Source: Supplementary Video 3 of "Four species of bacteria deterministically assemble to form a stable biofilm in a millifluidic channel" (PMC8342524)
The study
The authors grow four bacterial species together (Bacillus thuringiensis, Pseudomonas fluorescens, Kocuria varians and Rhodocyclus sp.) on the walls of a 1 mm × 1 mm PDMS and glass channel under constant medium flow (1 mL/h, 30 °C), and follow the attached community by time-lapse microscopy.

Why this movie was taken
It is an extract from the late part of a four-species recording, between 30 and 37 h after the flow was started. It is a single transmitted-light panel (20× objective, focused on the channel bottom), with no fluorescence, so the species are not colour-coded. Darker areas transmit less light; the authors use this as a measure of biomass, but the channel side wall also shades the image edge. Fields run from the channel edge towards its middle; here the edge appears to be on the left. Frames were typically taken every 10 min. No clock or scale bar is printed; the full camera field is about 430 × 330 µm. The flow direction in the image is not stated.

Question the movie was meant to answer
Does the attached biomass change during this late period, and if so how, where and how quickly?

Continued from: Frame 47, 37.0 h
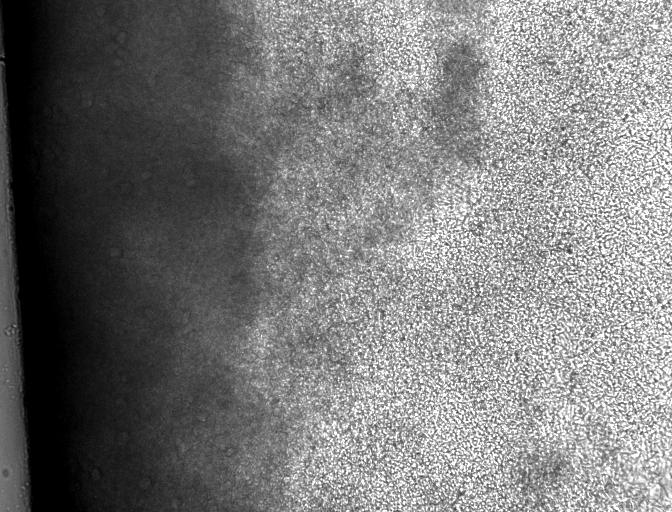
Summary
Four species share a film held to the channel walls by adhesion and probably matrix; growth and capture add biomass, while flow moves and removes it. From 30.0 to 33.2 h the wall-side film thickens, its dense front advancing about 20 µm per hour, though unevenly. Growth probably drives this, with capture adding to it. Loose biomass complicates the gain: at 32.3 h a lobe covers about 100 µm of floor, then is gone ten minutes later, and at 32.7 h the upper front drops back 20 to 30 µm. From 33.5 to 33.8 h dense film shifts along the wall, and by 34.0 h most of it has sloughed, leaving a semi-transparent layer about as dense as at 30.0 h. Slow recovery follows until 34.6 h. By 34.7 h a sheet arrives too fast for division; part clears at 35.0 h, and the rest has opened up by 36.8 h, leaving a strand. By 37.0 h the wall-side film has regained only a small part of the loss. Toward the middle, rods separate until about 33.2 h, then largely refill their clearings by about 34.3 h.

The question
The attached biomass changes, with slow gains interrupted by sudden loss and redistribution. Gain is concentrated beside the side wall over hours (30.0, 32.0 and 33.2 h). The main loss, along the whole visible wall, takes ten minutes or less (33.8 versus 34.0 h), when the dense front falls back about 90 µm on average. Recovery is much slower: over the next three hours the dense front regains roughly 5 to 25 µm, against some 60 to 80 µm gained between 30.0 and 33.2 h. The movie answers whether, where and how quickly clearly, to within its ten-minute interval, but how only partly. It cannot show the detachment path, which wall lost material, or which species took part. The blackest film transmits too little light to measure thickness, and overhead material counts as biomass without being attached floor growth.

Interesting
First, floor cells remain after the slough and beneath departing lobes. The film may fail internally, leaving a base that seeds regrowth, or the lost mass may have hung from another wall. I am confident that cells remain, but unsure where failure occurs. Confocal stacks with matrix and viability stains would test this.

Second, dense film shifts along the wall within about half an hour before sloughing. This could be mechanical weakening that predicts failure. Confidence is low, with only one slough; in the study's Supplementary Video 1, another four-species recording, the wall-side front shows no comparable collapse between 30 and 37 h, so such events do not strike every channel in this window. Imaging every few seconds across many events, with stepped flow rates, would test whether the shift recurs and depends on drag.

Third, far-margin rods spread apart, then refill their clearings, beginning before the slough. Local dispersal, motility, division and resettling are all possible. The change is clear despite a possible focus contribution, but its cause is not. Species-specific fluorescent strains, non-motile mutants and single-cell tracking at fixed focus would separate these.

